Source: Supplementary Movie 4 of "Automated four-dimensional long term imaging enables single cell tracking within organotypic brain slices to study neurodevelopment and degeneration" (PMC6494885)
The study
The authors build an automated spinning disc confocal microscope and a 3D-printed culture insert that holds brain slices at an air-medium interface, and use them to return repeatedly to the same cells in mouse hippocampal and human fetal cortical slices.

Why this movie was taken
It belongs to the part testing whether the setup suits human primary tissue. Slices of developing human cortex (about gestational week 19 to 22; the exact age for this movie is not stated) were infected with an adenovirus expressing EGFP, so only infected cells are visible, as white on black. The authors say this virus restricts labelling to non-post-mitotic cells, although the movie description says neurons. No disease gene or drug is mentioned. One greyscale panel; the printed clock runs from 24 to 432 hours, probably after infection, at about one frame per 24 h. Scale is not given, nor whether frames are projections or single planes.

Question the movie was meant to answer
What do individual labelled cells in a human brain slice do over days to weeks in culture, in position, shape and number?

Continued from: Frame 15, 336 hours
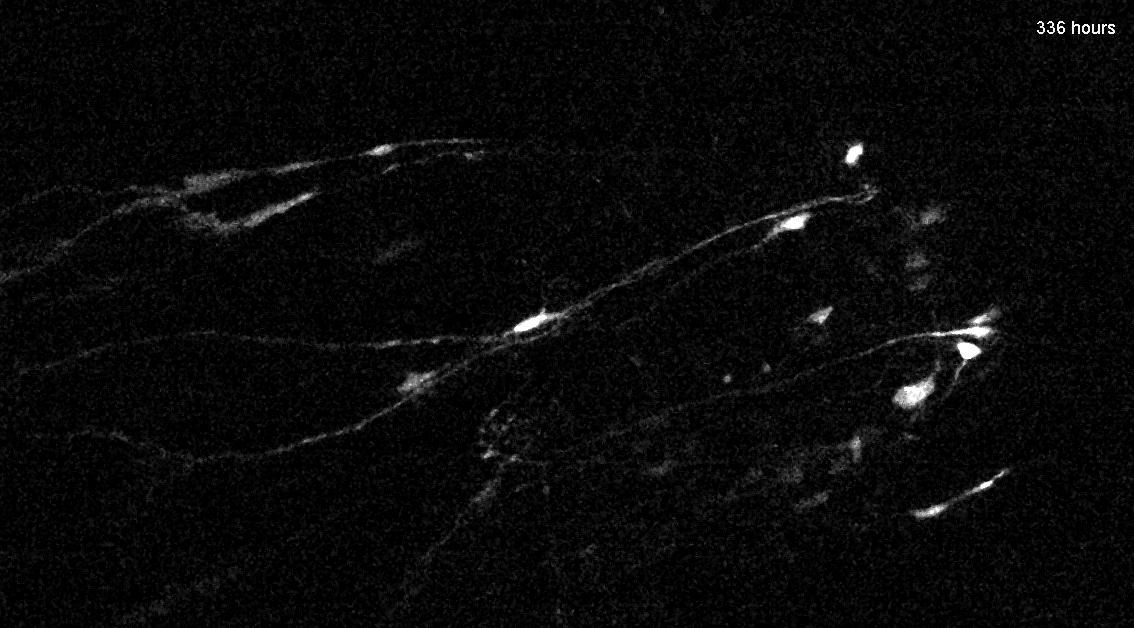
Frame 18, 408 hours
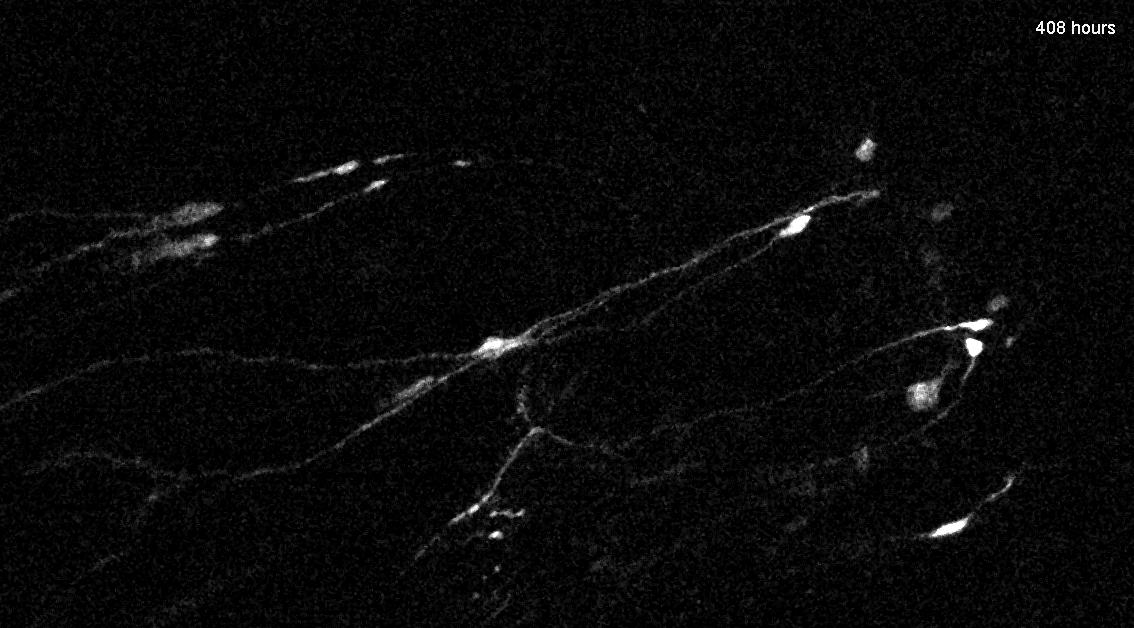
The surviving cells shift from long-distance migration toward maintaining and extending processes. Measured against deep cells that hold their positions, the inner soma that had jumped several lengths makes no net advance: it moves outward by about half its length by 360 hours and slips back by 408. The bright front soma, which is a different cell, creeps outward by about one soma length while the long fibres at its site persist. A side branch on the lower fibre becomes clear by 360 hours and remains, fitting collateral sprouting.

Near the inner margin, one cell's process becomes clearer as it curves around its neighbour. Further out, a tangled tuft on a long fibre condenses, while a more distinct forked process with a frayed end appears beyond it by 384 hours. Growth cone advance is possible, but this path was already faintly labelled, and by 408 hours puncta beside the end also allow branch fragmentation.

At the outer front, an elongated body contracts outward beside its partner. A swelling on its trailing process shifts outward by 384 hours, then pauses, consistent with rear retraction.

Loss continues: a small deep cell becomes two dots, then vanishes, probably apoptotic. Some bright cells dim but persist, which could be EGFP decline, stress or defocus.

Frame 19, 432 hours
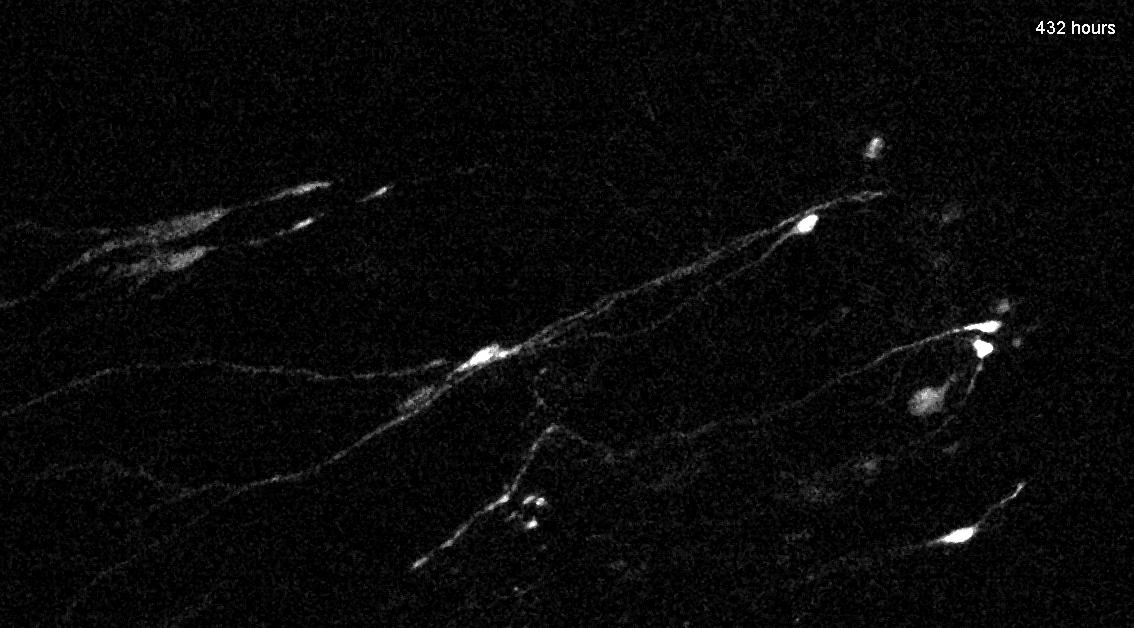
The long-distance phase has largely ended, and the remaining movement is at the outward side. Measured against the deeper cells, which hold their positions, the bright front soma advances by less than half its own length. It slides onto the lower of its two outward fibres and closes on its dim neighbour, probably by slow nucleokinesis; the inner soma that once jumped hardly moves. The upper fibre, which met the front soma yesterday, now stops just short. The soma may have passed a branch point whose base has thinned, or the fibre may belong to another cell.

At the outer front, two somata move outward modestly while the swellings on their trailing processes lie closer behind and little signal remains further back. Rear retraction, probably driven by actomyosin, has thus resumed after its pause, although a leftover segment could also mean fragmentation.

The forked process keeps its shaft and a bright tip while the nearby puncta cluster, favouring local loss of one branch over collapse of the whole process. The arc from one inner cell fades, which could be pruning or defocus. No bright soma disappears, so a small group survives to 18 days.

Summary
The labelled cells, probably immature neurons and progenitors, left a compact cluster by extending processes and then moving their bodies along them. More cells became visible over the first day, and at 24 hours many somata touched; by 48–96 hours spindle-shaped and broad-tipped cells led parallel outgrowth while others stayed anchored and branched. Through 264 hours fronts and somata advanced at different times, as expected when actin-driven protrusion alternates with nucleokinesis. Some branches served as routes, others were withdrawn, so neither an arbor nor a pause marked a final position.

Loss ran alongside migration. A follower at the front became three small bodies by 288 hours and disappeared by 312, when the anchored arborised cell also vanished. Later, survivors mainly kept long, thin fibres and moved slowly: one inner soma jumped several lengths by 336 hours and then made no net advance, while the bright front soma crept about one and a half lengths by the end. The brightly labelled area peaked at 96 hours and fell to roughly a sixth of that peak. At 432 hours about ten cells were recognisable, roughly half bright.

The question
Partly. The movie clearly shows cells of a human slice migrating outward, remodelling their processes and, in some cases, surviving to 432 hours. The 24- and 96-hour frames show dispersal and polarisation; 168 and 264 show continued movement alongside anchored cells; 432 shows fewer cells with long fibres. Visible number first rises, then falls, but late EGFP expression, arrival, division, dye-like dilution of the viral genome, defocus and death all affect the count. Daily images leave many identities uncertain, and no mitosis is seen. A companion movie from the same study names a cell with a similar thick leading process an outer radial glial cell, and GFP adenovirus labels progenitors in human cortical slices elsewhere (PMC7467727), so progenitors are likely among these cells. Without identity markers here, neither neuronal maturation nor the proportion of glia can be established.

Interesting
1. Trailing processes have different fates. The front cell's inner process still reaches the same inner site from 144 to 432 hours, while two outer cells shorten theirs. A retained process could become an axon, as the trailing process does in migrating mouse cortical neurons (PMC4844105). Confidence: moderate for the contrast, low for axon identity. Test: hourly imaging, then staining for TAU, ankyrin G and MAP2.

2. Several cells follow nearly parallel paths. They could share radial fibres, follow one another or grow over a surface. Confidence: high for alignment, low for cause. Test: label vimentin-positive fibres and vessels, map the slice edge, and cut suspected guides.

3. One inner soma is replaced by two small ones by 240 hours; one probably jumps by 336 hours. This could be progenitor division followed by migration, or two overlapping cells. In the companion movie, the cell named as outer radial glia likewise appears as two bodies from 144 hours. Confidence: low. Test: a nuclear reporter imaged every 10–20 minutes, EdU, and staining for SOX2, HOPX, EOMES and DCX.

